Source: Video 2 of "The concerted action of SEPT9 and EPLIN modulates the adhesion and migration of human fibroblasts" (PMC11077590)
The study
The authors vary the levels of SEPT9, a septin cytoskeleton protein, and EPLIN, an actin-bundling protein that binds it, in cultured human fibroblasts, and examine cell adhesion, migration and actin organisation.

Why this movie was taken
It is the wild-type reference for following cell protrusions during migration; companion movies show cells with EPLIN knocked down or overexpressing EPLIN without its SEPT9-binding LIM domain. The cells are unmodified 1306 human dermal fibroblasts, treated with 100 nM SiR-actin, a live actin dye, for 15 h before microscopy. Single grayscale panel: brighter means more SiR-actin signal. Fluorescence time-lapse on a spinning-disk confocal system. The printed clock runs from 00:00 to 08:45 h over 71 frames, about 7.5 min apart. A white scale bar is at lower right; its length is not stated for this movie. The frames carry no condition label; identification rests on the file number and caption.

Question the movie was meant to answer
Where do actin-containing protrusions (the caption names lamellipodia) appear on a wild-type fibroblast, and how do they and the cell change over time?

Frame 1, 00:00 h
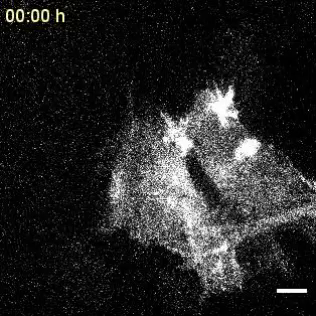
A migrating fibroblast advances by polymerising actin against its membrane. Branched, Arp2/3-nucleated networks push out flat lamellipodia and parallel bundles push out spikes, while adhesions grip the substrate and myosin-loaded bundles pull the body along. EPLIN crosslinks and stabilises actin filaments, and septins such as SEPT9 help organise and anchor them. This unmodified cell therefore sets the normal pattern of protrusion against which EPLIN loss, or loss of its SEPT9-binding domain, can be judged. SiR-actin binds filamentous actin, so signal reports mainly polymer; it derives from jasplakinolide and may itself slow filament turnover.

At the start the cell is broadly spread and its actin is uneven. Dense actin clusters sit at or near one side of the cell, and two bear short, spiky projections, as expected of ruffles or small protrusions, though a single frame cannot show whether they are advancing. A third, compact patch without spikes could be a ruffle, an actin aggregate or accumulated dye. On the opposite side, a concave margin is lined by an actin band, probably a contractile bundle spanning adhesions. The elongated actin-poor slot may be the nuclear region or a gap between overlapping lobes or cells. No clear front or rear can be assigned yet.

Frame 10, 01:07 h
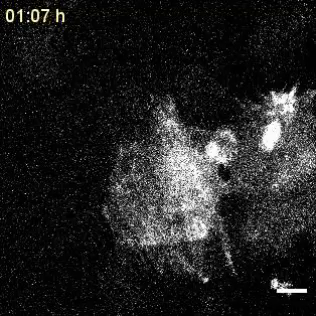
The slot proves to be a gap rather than the nuclear region, so this is probably two neighbouring fibroblasts, or two lobes of one cell, remodelling their contact. The gap widens until, between 00:30 and 00:45, the actin band that closed its lower end disappears and the gap opens below. The band was probably contractile and either detached or disassembled; the right-hand cell then spreads into the former concavity, consistent with lost edge tension allowing lamellar protrusion.

By 00:45 an actin-rich, ring-like structure appears at the top of the gap. The cells then close together again around it, leaving only a small hole by 01:07. The ring could be a curled ruffle or a macropinocytic cup.

The left cell's lower extension narrows to thin strands, probably retraction fibres still held by adhesions. Its spiky cluster is gone by 00:15, whereas the right cell's persists as that cell shifts away. The compact patch also persists and moves, favouring an aggregate or dye accumulation over a ruffle.

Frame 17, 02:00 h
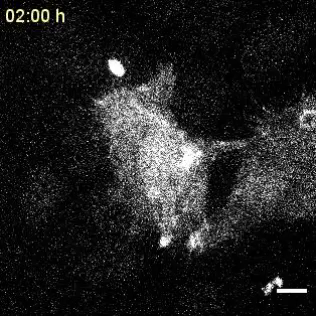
The left-hand fibroblast is now becoming polarised, after a second cycle of detachment and re-contact with its neighbour. Between 01:07 and 01:30 the contact pulls apart to a narrow upper bridge, while the right cell's lower margin withdraws. By 01:45 that margin has spread back to meet the left cell below, enclosing a new gap. The surviving bridge, still visible as a thin strand at 02:00, probably holds through adhesions under tension, though it also leaves one cell with two lobes possible.

The left cell's lower extension lengthens until 01:30, then is gone by 01:45. From then the cell extends a broad lobe upward, probably lamellipodial, while its lower left side withdraws and its base tapers to an actin-rich tip. This suggests front polymerisation coupled to rear contraction.

The ring collapses into a dense actin cluster beside the bridge, which fits a folded ruffle. The right cell loses its compact patch, and a similar body appears off the cells by 01:45, possibly the same loose aggregate.

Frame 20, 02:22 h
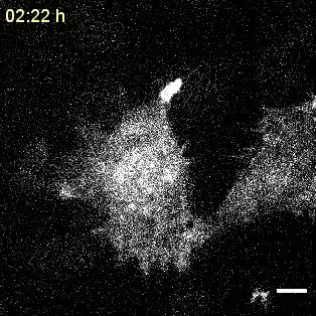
The left-hand fibroblast reverses its short-lived polarity: what had looked like its rear now spreads, while the upper lobe draws back. From 02:07 its left flank pushes outward, reaching an extension with an actin-rich tip by 02:22. The tapered base also widens and advances into a broad sheet with a toothed edge, which fits lamellipodial protrusion, the teeth probably being bundles or adhesion points. My earlier front-and-rear assignment was therefore premature. Such switching suggests that branched-actin assembly is relocating while contractility moves away from the base.

The upper bridge thins and is lost by 02:22, and the dense actin cluster beside it fades from 02:07, consistent with adhesion release and disassembly of its filaments, though movement out of focus could contribute. The lower contact with the neighbour persists.

The bright compact body meets the cell's narrow upper protrusion at 02:07, then comes down with it as it shortens. It is probably a loose aggregate snagged by the cell, rather than a ruffle the cell built.

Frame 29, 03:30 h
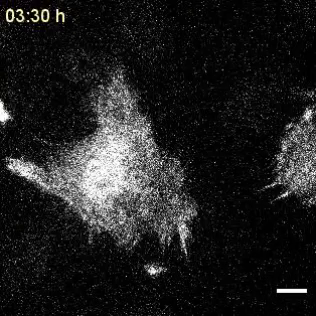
The two fibroblasts finally separate, settling that these are two cells rather than lobes of one. Their lower contact narrows from 02:30, is drawn into a thread by 03:15 and is gone by 03:22, while the right cell withdraws, leaving short spikes that are probably retraction fibres. A concave, actin-rich edge links the thread to a lengthening tail from the left cell's base, as expected of a bundle under tension between adhesions. The tail shortens in the same interval as the thread is lost and is down to short spikes by 03:30, so rupture or adhesion release probably let it recoil.

The left cell's actin-rich body moves away from its neighbour mainly by 02:45, while the contact still holds, so that movement is not simply recoil after the break. Its first flank extension is lost by 02:45; a broad, faint sheet replaces it by 03:00, probably a lamellipodium, whose lower edge gathers a bundle and becomes a narrow arm. An upper lobe appears at 02:52, draws back by 03:07, then extends again from 03:22, so protrusion is still split between sites.

The bright body leaves the cell at 02:30 and crosses open substrate, confirming it is loose and at most briefly snagged.

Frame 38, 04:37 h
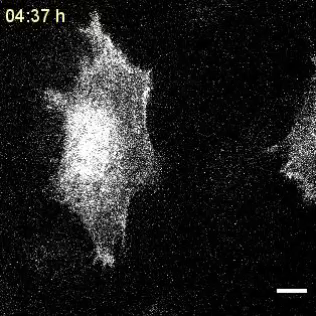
The left fibroblast turns from a multi-armed shape into an elongated one, about twice as long as wide by 04:37, concentrating protrusion at its upper end while its lower end stays almost in place. By 03:45 the toothed base has gathered into a tapered tail, later tipped with dense actin. That tip hardly advances or retreats while the upper end extends and the thick, actin-rich body follows it, so the tail is probably held by adhesions.

The upper lobe first narrows into a finger by 04:00, then broadens with several prongs by 04:15. The space between its tip and a new corner on the neighbour-facing side fills with a sheet by 04:37, consistent with lamellipodial actin filling in between adhered points. Below that corner an actin band lines a concave edge, probably a contractile bundle between adhesions.

The flank arm thins by 04:15, shortens to a corner by 04:30 and is gone by 04:37, removing one competing site. Higher on the same flank, where weak prongs stood at 04:15, a separate short knob forms by 04:30 and remains at 04:37. This resembles polarity, but the knob and earlier reversals urge caution.

The neighbour sends a pointed protrusion across the gap from 03:37, then largely withdraws it by 04:37 without re-contact.

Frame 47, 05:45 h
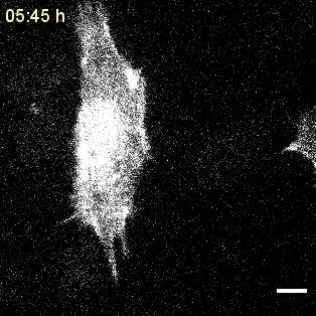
The left fibroblast strengthens its elongated axis, from about two to three times as long as wide within the field, but it lengthens mainly by protruding rather than by moving its body. Its upper end rounds and draws back slightly by 05:00, then splits into two prongs. The central one surges past the field edge between 05:15 and 05:30, while the flank-side prong thins and is gone by 05:45; the short knob lower on that flank had already withdrawn by 04:45. Competing protrusions are thus reduced towards one. The actin-rich body barely follows, so traction has yet to translate into clear locomotion.

The lower end is less fixed than I suggested: its tip extends by 05:07, then gives way to a blunt, toothed margin at 05:22. By 05:45 this margin has drawn up, leaving thin strands that are probably retraction fibres, although the longest could be a new spike. Adhesion release with actomyosin contraction would explain this rear-like behaviour.

The neighbour-facing concavity straightens as its lower projection withdraws. Dense actin at the upper corner by 05:45 may be a ruffle.

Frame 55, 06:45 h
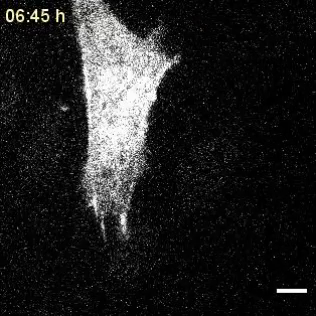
The left fibroblast now couples protrusion to body movement, so its elongated axis begins to work as locomotion. Its actin-rich body moves toward the upper end, most clearly from 06:15, and leans toward the neighbour-facing corner. That is the traction step I found missing earlier.

The dense actin at this corner gives way to a thin spike at 05:52, then a stout, actin-rich point by 06:07, so the patch marked a site of new protrusion. As the point lengthens, a sheet widens the upper lobe behind it, and a fainter second prong appears by 06:45. Branched-actin growth between adhered spikes would explain this. The edge below the point becomes smoothly concave and the opposite flank straightens along a thin actin line, probably both under actomyosin tension.

The lower end re-extends briefly at 06:15, then blunts abruptly by 06:22, leaving two strands by 06:45. This fits stepwise adhesion release at a rear. The neighbour leaves the field by 06:22, without renewed contact in view.

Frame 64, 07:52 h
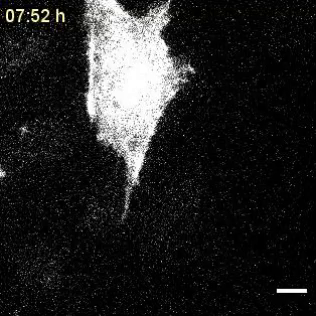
The fibroblast now pulls its rear in behind the advancing body, continuing the locomotion that began around 06:15. By 07:00 its two lower strands have given way to a single tapered tail. The tail tip then stays almost in place from 07:07 to 07:52 while the body moves up and the tail thins to a strand, so it is probably held by a remaining adhesion and stretched by actomyosin contraction. The rest of the rear shortens into a compact, actin-dense body; gathering and thickening of the cell could explain the stronger SiR-actin signal, though focus may contribute.

Along the flank, the edge bundle thickens and by 07:30 stands partly free as a downward spike, probably anchored while the margin beside it withdrew; by 07:52 it has shortened.

Protrusion remains divided and unsteady at the front. The second prong grows into an arm reaching the field edge by 07:00, separated from the upper lobe by a concave margin. It collapses to fine spikes at 07:37, then pushes out again to the edge by 07:52, so this site can lose and rebuild its protrusion within about 15 minutes. The neighbour-facing point lengthens into a spike by 07:15, then gives way to a short toothed sheet, probably a small lamellipodium.

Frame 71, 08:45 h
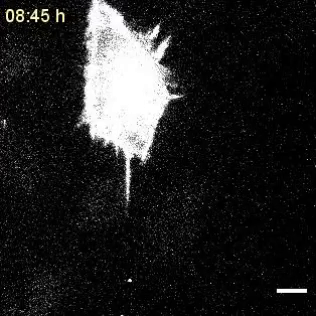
The fibroblast's locomotion stalls, and the cell draws in into a more compact shape. Its actin-rich body stays nearly in place, settling slightly back, while the visible upper lobe narrows at the field edge and the rear draws up into a blunt, toothed margin. The lobe's end lies out of view, but contraction has probably outpaced protrusion and adhesion at the front, so the drive begun around 06:15 was not sustained. SiR-actin signal intensifies across the body, as gathering and thickening would produce, though added polymer or focus could contribute.

The second prong collapses to fine spikes by 08:07. One is a stout, actin-rich spike by 08:15, then shortens from 08:37, leaving two stubs. The neighbour-facing sheet likewise withdraws around two spikes by 08:15, one of which remains prominent. These are probably bundles exposed as the membrane between them retreats, although the stout spike may have grown anew. A flank spike appears at 08:22, persists at 08:30 and is gone by 08:37.

The tail remains a thin strand whose tip shifts only slightly toward the body, mostly in the last 15 minutes, probably still held by a residual adhesion.

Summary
A fibroblast moves when actin polymerisation extends its edge, adhesions hold the new ground, and actomyosin draws the body forward and frees the rear. These steps were only loosely coordinated here. Until about 03:15 two fibroblasts repeatedly separated and re-formed contact, while the followed cell shifted protrusion between its upper lobe, base and flank. Its body moved away from the neighbour mainly between 02:00 and 02:45, before the last thread was lost (03:15–03:22). That cell then elongated (03:45–04:37), losing its flank arm by 04:37 and a separate flank knob by 04:45. It lengthened further, mainly by protrusion, to 05:45. The actin-rich body then advanced, most clearly from 06:15, and the rear followed by 07:52, leaving a tail probably held by residual adhesion. By 08:45 locomotion had stalled: the visible upper lobe narrowed, side protrusions shrank to spikes and the cell became compact. Contraction had probably outpaced protrusion. Adhesions, myosin, EPLIN and SEPT9 were not labelled, so their roles are inferred from actin and shape.

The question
The movie answers this partly. Actin-containing protrusions arose at several sites: the upper lobe (02:00), base and flank (02:22–03:00), then mainly the upper end and neighbour-facing corner (04:37–07:52). Side protrusions lasted from about 15 minutes to about an hour and a half, and the second prong collapsed and regrew (07:37–07:52); the upper lobe re-formed from 03:22 and, though its shape kept changing, was held to the end. The cell changed from broad and multi-armed to elongated (04:37, 06:45), then compact with spikes and a tail (08:45). Broad sheets fit lamellipodia, but no marker separates branched networks from bundles, and 7.5-min sampling misses fast ruffling. The upper end left the field from about 05:30. SiR-actin can itself slow migration, as shown in HeLa cells at five times this dose (PMC12684325). One followed cell cannot define the wild-type range; the companion EPLIN-knockdown movie also shows a cell switching protrusion sites and reversing direction, so switching alone does not reveal what EPLIN or SEPT9 contributes.

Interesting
First, sustained elongation followed the final loss of contact (03:15–03:22), yet the body had already moved away while contact held. In contact inhibition of locomotion, first characterised in fibroblasts, cells repolarise away from a contact and then separate (PMC4761371); release of tension could also contribute. Confidence is low, from one event. Compare isolated and colliding cells, or cut contacts by laser.

Second, an actin ring appeared at the contact by 00:45 and collapsed into a dense cluster; another is visible in the neighbour at 02:00. These could be macropinocytic cups or circular dorsal ruffles, which fibroblasts can form repeatedly (PMC4289068). The rings are clear, their identity uncertain. Image z-stacks every few seconds with fluorescent dextran, and test inhibition of Arp2/3 or PI3-kinase.

Third, SiR-actin signal rose well before the cell compacted: its mean over the visible cell increased by about a quarter from 04:37 to 05:45, while the cell elongated, and by about 60% by 08:45, when roughly two-fifths of the cell area was saturated. The dim background did not rise, which argues against a general brightness change. Thickening is likely late on, but dye accumulation, filament stabilisation by the dye, focus or stress is possible. The rise is certain, its cause not. Pair a volume marker with low-level LifeAct, vary dye and light dose, and image unstained controls by phase contrast.

